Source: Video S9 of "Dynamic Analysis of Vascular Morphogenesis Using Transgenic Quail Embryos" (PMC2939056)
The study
The authors made transgenic quail, Tg(tie1:H2B-eYFP), whose endothelial cell nuclei are fluorescent, and filmed and tracked these cells in living embryos cultured outside the egg, ventral side up, to study early blood vessel formation.

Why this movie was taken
Wide-field microscopy resolved depth poorly, so two-photon microscopy was used to follow cells of the paired dorsal aortae in 3D, next to somites 2-6, from stage 11 through 12. The embryo is untreated. Left: H2B-eYFP nuclei (green), longitudinal view. Bright signals in the midline are non-specific excitation of yolk. Right: tracked cells from the same data, orange for dorsal wall and cyan for ventral wall, assigned by where each nucleus was first detected; the lines on the spots are presumably recent tracks. The caption calls the tracking panel "bottom", but here it is on the right. Imaged volume about 450 x 450 x 111 µm (3 µm z-steps). The caption gives 7.5 min per cycle for 6.5 h; the printed clock runs to 5 h 52 min over 45 frames (about 8 min each). Which end is anterior is not labelled.

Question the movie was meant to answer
How do endothelial cells of the dorsal and ventral walls move while the aortae form?

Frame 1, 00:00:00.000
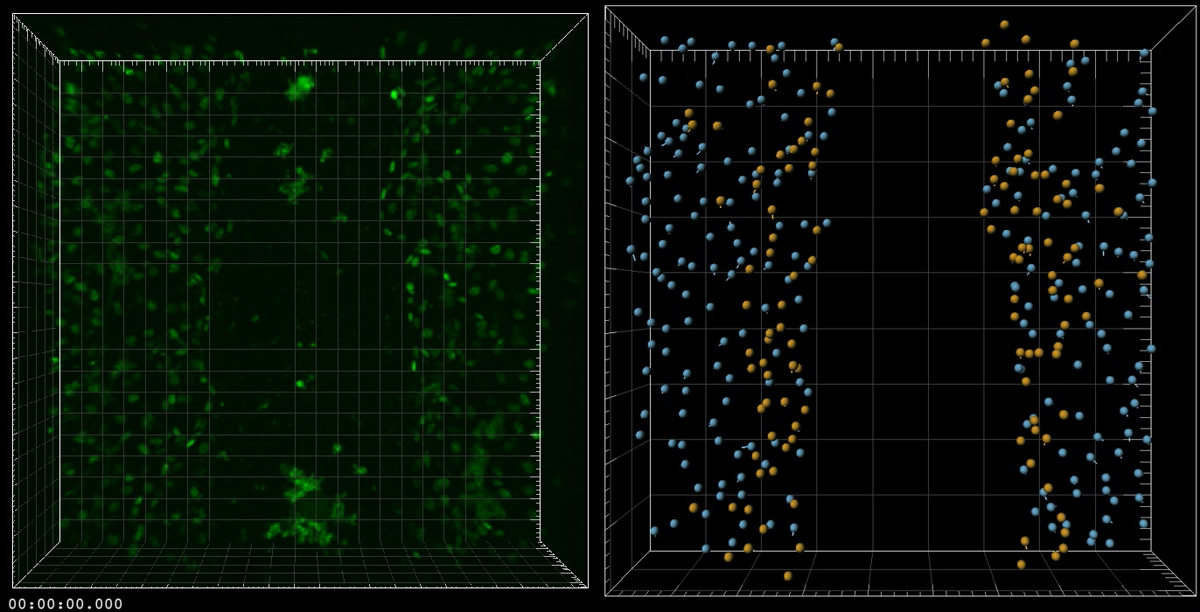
The paired dorsal aortae are assembling on either side of the embryo's midline, beneath the somites and above the endoderm. Each is a thin endothelial tube with a dorsal wall facing the somites and a ventral wall facing the endoderm, and laterally it connects with the vascular plexus that links it to the yolk sac circulation. The tie1 promoter marks endothelial cells, and H2B-eYFP labels their chromatin, so nuclei can be followed while cell outlines and lumens stay unseen. From other work, avian aortae begin at HH8 as cords of angioblasts from splanchnic mesoderm, and somite-derived endothelium later joins the roof (PMC7717972); repulsive cues from the notochord help keep the midline free of vessels (PMC7986287). In quail, heartbeat and blood flow begin at about HH10 (PMC3667859), so some flow is likely already.

The two aortic territories are already populated: dense nuclei form two bands, separated by a nearly endothelium-free midline roughly 150–200 µm wide and narrower toward one end, probably the head end. The bright midline clumps are yolk signal. Dorsal-wall cells concentrate in a medial strip, whereas ventral-wall cells extend much farther laterally, probably into the adjoining plexus. The primordia are therefore laid out, but still broad and loosely bounded.

Tracks are barely begun, so no motion can be read yet. The test is whether the two walls' cells move differently, and whether they stay within their wall.

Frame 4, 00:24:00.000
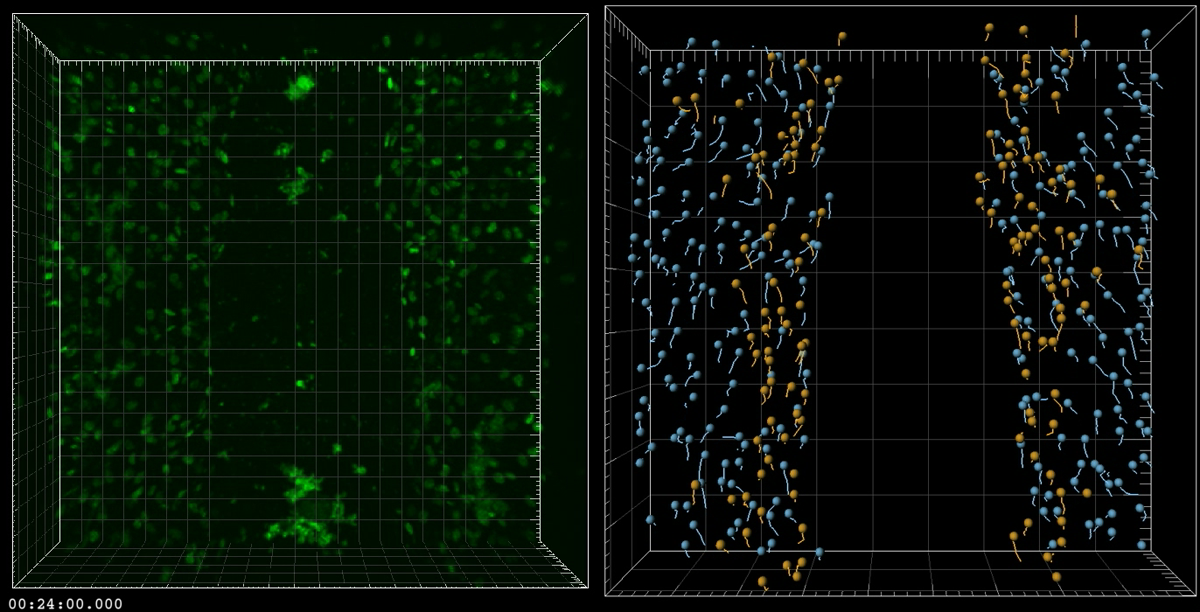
Both aortae's endothelial cells are already moving as collective streams, mostly along the vessel axis toward the end where the midline gap narrows. Their tracks trail behind them on both sides, and many medial cells have advanced roughly 10–30 µm, about 0.5–1 µm/min. The midline yolk deposits barely shift, which argues against simple drift of the whole field.

The walls begin to differ. Dorsal-wall cells mainly travel lengthwise within their medial strip, while many lateral ventral-wall cells move obliquely, combining axial travel with a medial component on each side. That would bring plexus-side cells toward the aorta and condense its broad primordium. The medial borders hold, so the midline stays free of tracked cells.

Neighbours advance by different amounts, suggesting cell rearrangement within the sheet, though tissue flow probably carries part of the motion and nuclei alone cannot separate the two. This view does not resolve whether any cell has changed wall.

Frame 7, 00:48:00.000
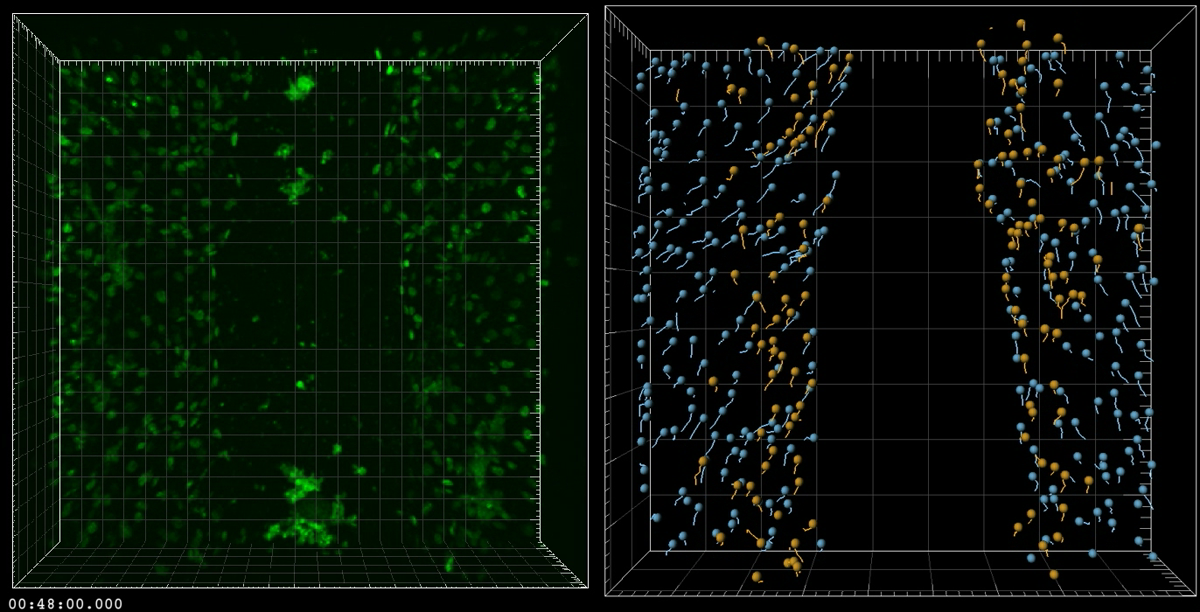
The two walls of the aortae now differ more in heading than in speed. Ventral-wall cells, especially in the left-hand aorta, have turned from mostly axial travel to a steeper diagonal toward the midline, and halfway along the vessel some tracks run nearly transversely. On the opposite side, ventral-wall cells also slant medially but keep a stronger axial component. Dorsal-wall cells cover about the same distance, a median of roughly 9–11 µm in 24 minutes in both walls, but lie closer to the vessel axis; those of the left-hand aorta, most of all near the narrow end, also slant medially, whereas those on the right show almost no net sideways shift.

The ventral sheet is therefore converging on the aorta more than the dorsal wall does. Guided migration from the plexus or deformation of the underlying endoderm and matrix could each produce this, and nuclei alone cannot separate them. Both walls of both aortae appear to pause in two of these three steps, which may only mean that the frames are unevenly spaced. Medial borders still hold, so incoming cells appear to turn along the edge rather than cross it, consistent with a midline barrier. Where the two populations overlap here, they may lie at different depths, so overlap is not evidence of wall exchange.

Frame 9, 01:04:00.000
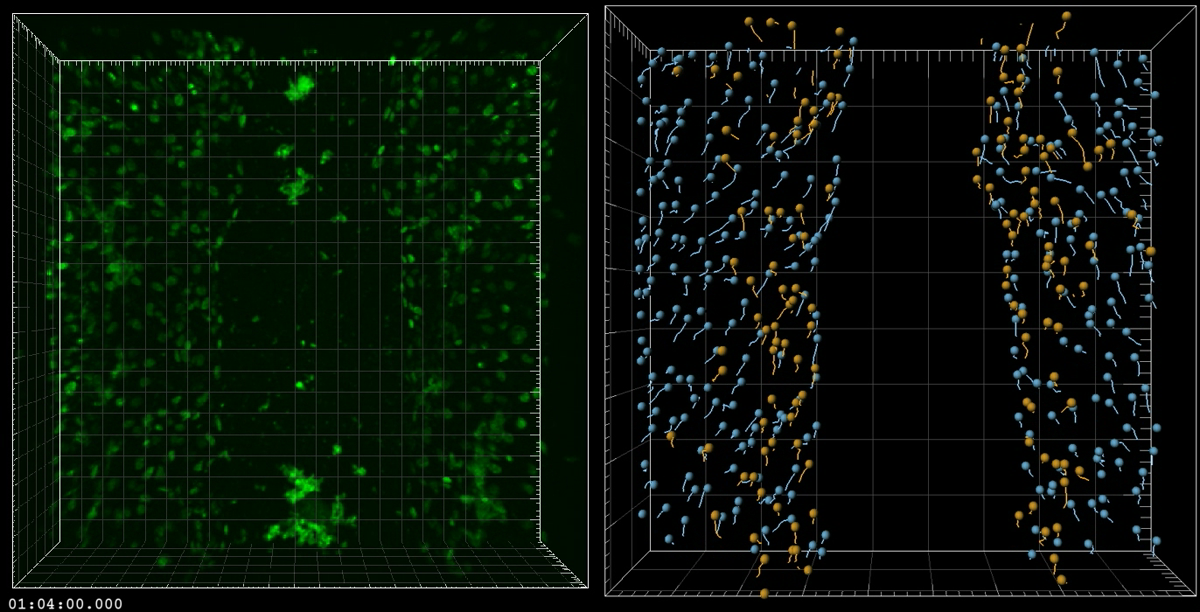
Ventral-wall cells that converged on the left-hand aorta are now collecting along its medial border and turning lengthwise. Several form a near single file there, with curved tracks running from a diagonal approach into axial travel. The front cell advances about 15 µm in 16 minutes, while one joining from behind covers nearly twice that, so followers are partly filling the gap behind it. This supports the earlier idea that the border redirects incoming cells. Midline inhibition, confinement by matrix and adhesion to cells already at the edge could each do this, and nuclei alone cannot tell them apart.

The right-hand aorta shows less of this. Its medial edge holds its position, but one ventral-wall cell near the medial bulge moves about 20 µm almost straight toward the midline without crossing the edge. Dorsal-wall cells on both sides still mostly shift lengthwise, so the walls remain distinct, probably with ventral cells adding to the medial side of the vessel.

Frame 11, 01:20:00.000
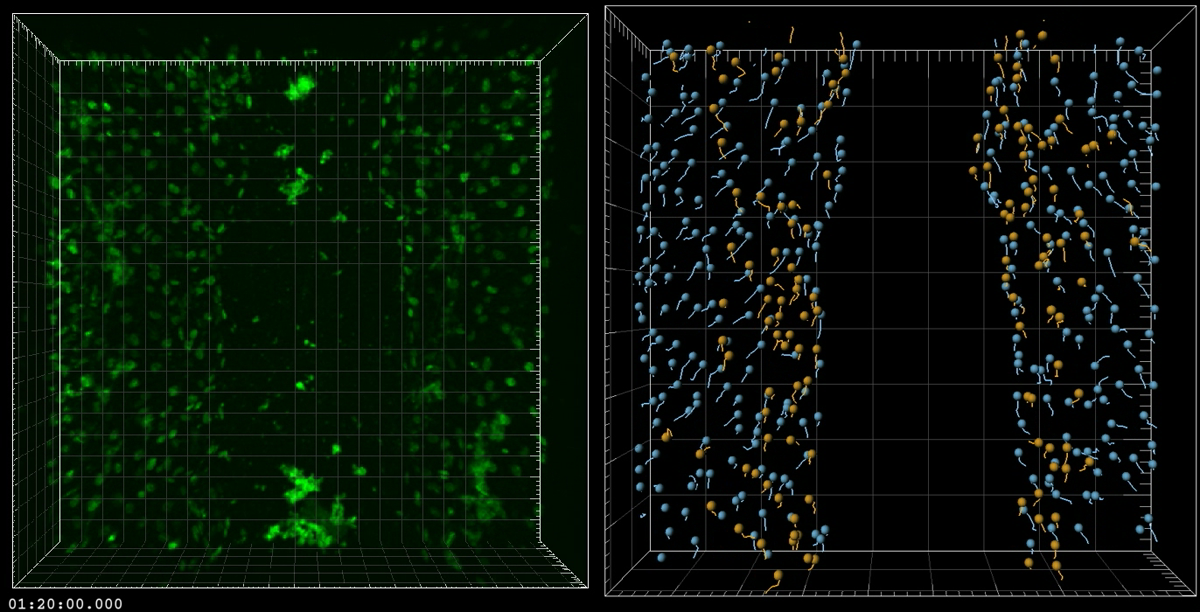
The two walls of the left-hand aorta are now sliding past each other across its width, most clearly toward the narrow end. Several dorsal-wall cells away from the medial edge drift laterally as they advance, their tracks trailing toward the midline, while ventral-wall cells in the same region still move diagonally toward it. This refines the earlier reading of dorsal movement as mostly lengthwise: that still fits the medial dorsal cells, some advancing only about 10 µm. Opposed motion cannot come from one uniform tissue drift. It could reflect circumferential movement around the forming tube or layers dragged by different neighbouring tissues; no cell is seen passing between walls in this view.

Along the medial edge, the front of the ventral file closes up while its rear falls behind. The leader advances about 14 µm in 16 minutes and the next two about 20 µm, but the cell behind them covers only about 12 µm, so a gap opens there. The border thus sets a common direction but not a common pace. Both medial borders hold.

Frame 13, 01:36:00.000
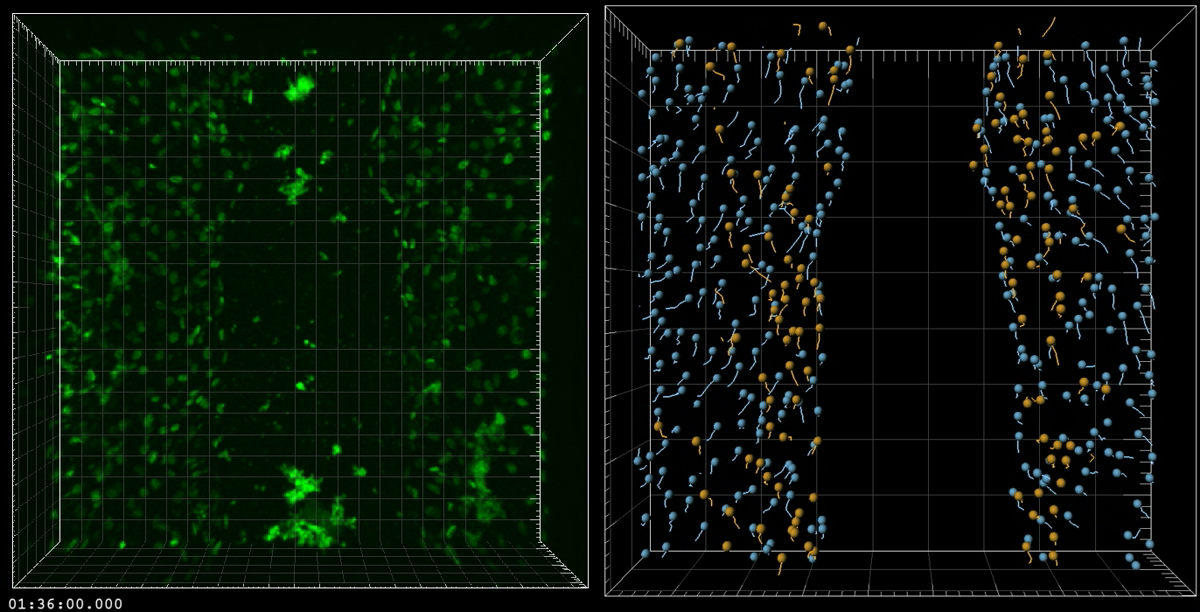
Shear between the two walls of the left-hand aorta continues, and the dorsal wall now shows rearrangement within its own layer. Midway along the vessel, one dorsal-wall cell moves about 25–30 µm laterally and forward in 16 minutes, leaving a long track that slants back toward the midline. A dorsal neighbour ahead of it advances only about 15 µm, nearly straight along the axis, so the gap between them shrinks. Uniform stretching of the sheet would not readily give such different paths, which makes individual migration or neighbour exchange more likely, though local tissue deformation remains possible.

Ventral-wall cells beside them still stream diagonally inward, with several closing on the medial border. In the file already there, the leader pulls ahead about 19 µm while the cells behind it advance only about 5–6 µm, so the file stretches; local crowding or tighter cell contact could hold the followers back. Ventral cells of the right-hand aorta also slant medially, and both borders hold. A few dorsal tracks end abruptly, but this need not mean cell loss or division, and no wall crossing is resolved.

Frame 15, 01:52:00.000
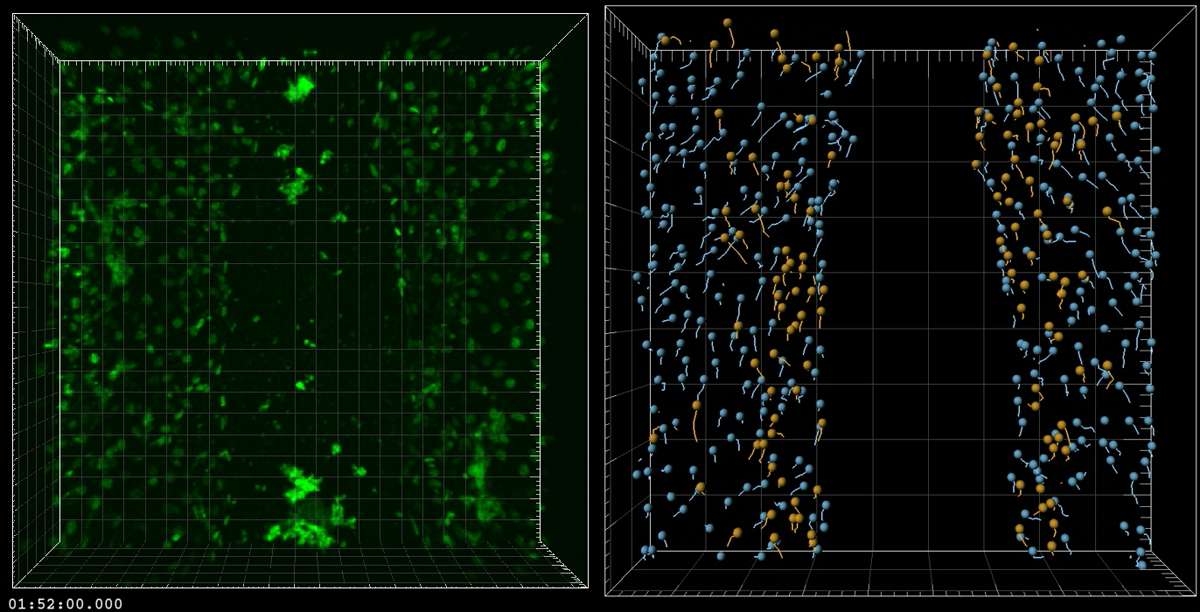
The left-hand aorta's medial file is no longer advancing as one train. Near the narrow end, one leading ventral-wall cell presses about 17 µm forward and slightly medially, following the bulging border. A neighbour advances similarly but curls away from the midline, while a cell behind barely moves and its follower closes on it. Spacing therefore opens ahead of the stalled cell and shrinks behind it. Unequal adhesion or local crowding could do this; the border redirects cells but apparently does not set a common pace.

Ventral convergence is as strong in the right-hand aorta as in the left, about 4 µm medially in 16 minutes for the typical cell, and two cells midway across move about 13–14 µm almost straight medially. A dorsal-wall cell at its medial bulge stays nearly fixed while dorsal neighbours just ahead advance 11–14 µm, so dorsal movement is uneven too. In the left-hand aorta, a far-lateral dorsal cell covers about 30 µm lengthwise, roughly twice the pace of a medial-edge dorsal cell. Individual motility probably adds to any tissue flow. The midline stays clear.

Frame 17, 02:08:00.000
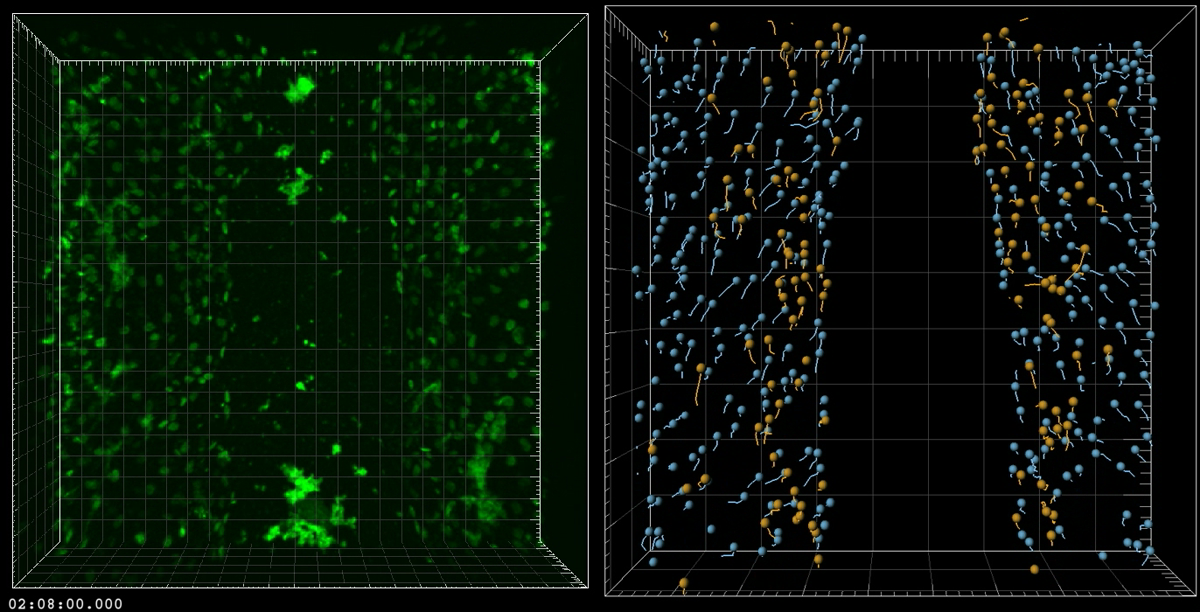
Wall-on-wall shear shows clearly in one cell of the right-hand aorta. Midway along it, one dorsal-wall cell slips about 18 µm almost straight laterally, while nearby ventral-wall cells slant medially, their tracks trailing outward and back. Lateral dorsal slips have occurred on this side before as smaller shifts, and only about one in nine of its dorsal cells moves clearly outward in this interval, so the opposed motion is bilateral but not yet general. A dorsal neighbour appears to go about 45 µm laterally and forward, mostly in the first 8 minutes, but nuclei are crowded there, so that leap could be a linking error.

Ventral-wall cells now line this aorta's medial edge in a clearer file. Toward the narrow end one advances about 13 µm, while the rearmost pair shift only 3–5 µm, so the file is stretching. The dorsal cell that had stalled at the medial bulge has moved on about 12 µm, so its arrest was temporary. On the left, the far-lateral dorsal cell keeps its pace of about 30 µm per 16 minutes, suggesting persistent migration. Both midline borders hold.

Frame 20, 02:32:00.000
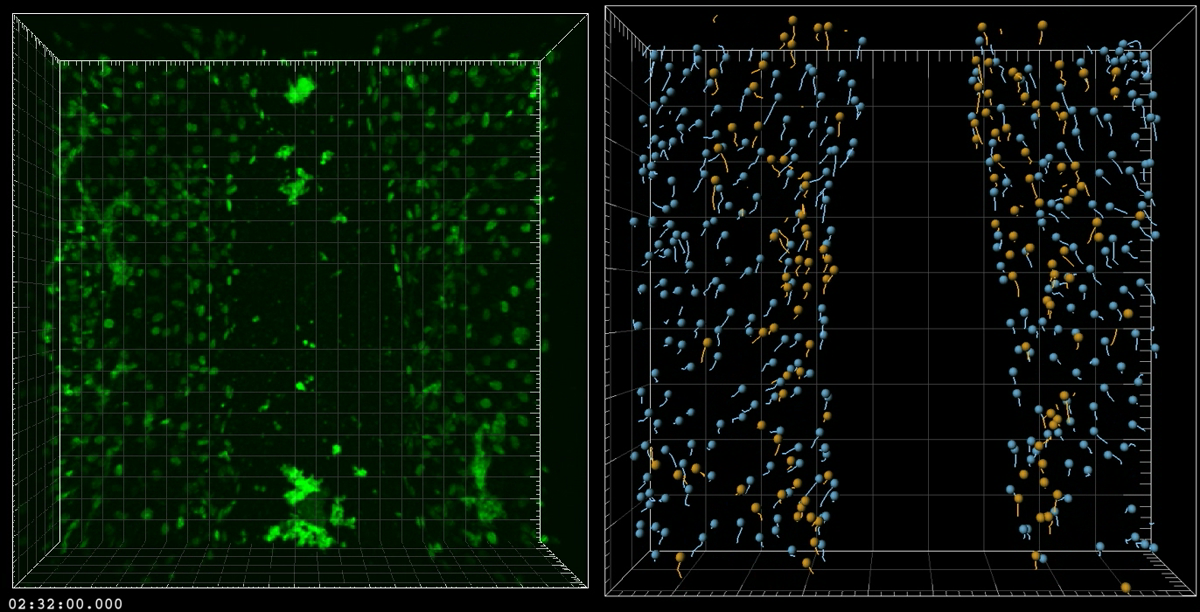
The medial edges of both aortae are being lined by cells of both walls, which advance at unequal paces. Near the narrow end of the right-hand aorta, one dorsal-wall cell slides about 23 µm forward and medially along the border in 24 minutes, while the dorsal cell beside it covers about 10 µm. A ventral-wall cell runs alongside, so the two layers meet there. The study's transverse view of the same imaging (Video S10) shows this edge as the tube's medial side, and at this time a few cells first detected ventrally already stand high on it, among dorsal-wall cells, in both aortae. Ventral cells that reach the border therefore probably climb around it into the dorsal wall. Farther back, the last ventral cells of the file creep only about 4–7 µm.

On the left, dorsal and ventral edge cells advance a more even 12–17 µm. Ventral cells there keep converging, by a median of about 6 µm. One step in this interval is short in every wall and vessel, probably from uneven frame spacing.

The far-lateral dorsal cell on the left has slowed to about 24 µm in 24 minutes, so its direction persists better than its speed. On the right, the dorsal cell with the suspect leap appears to continue laterally and forward, but only about 25 µm, which supports its heading more than its earlier speed. The midline stays clear.

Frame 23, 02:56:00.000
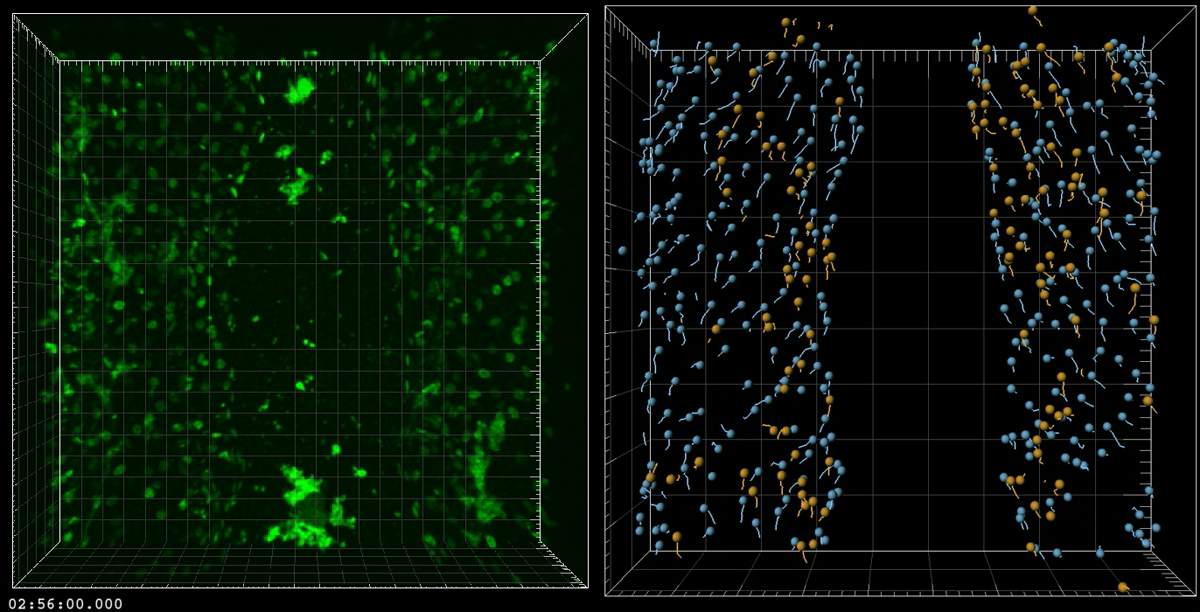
The right-hand aorta's medial edge is compacting and moving more evenly, while dorsal cells farther out travel faster. The rear ventral cells that had been creeping now advance about 9–14 µm in 24 minutes, close to the 9–14 µm of most dorsal and ventral edge cells ahead, so their slowing was temporary. Near the narrow end, one dorsal-wall cell shifts about 10 µm medially toward the edge, then turns forward, so the dorsal wall probably also adds cells to this margin.

Midway across this aorta, two adjacent dorsal cells move together about 22–27 µm, nearly straight lengthwise. Local coupling or shared tissue flow could explain this, so dorsal motion is not purely individual.

On the left, ventral cells keep leaving medial tracks along the whole vessel, so convergence continues. The far-lateral dorsal cell's track ends, leaving its fate unknown. Two of the three steps are short in both walls and both aortae alike, so the low totals here probably reflect uneven frame spacing rather than slower cells. The midline stays clear.

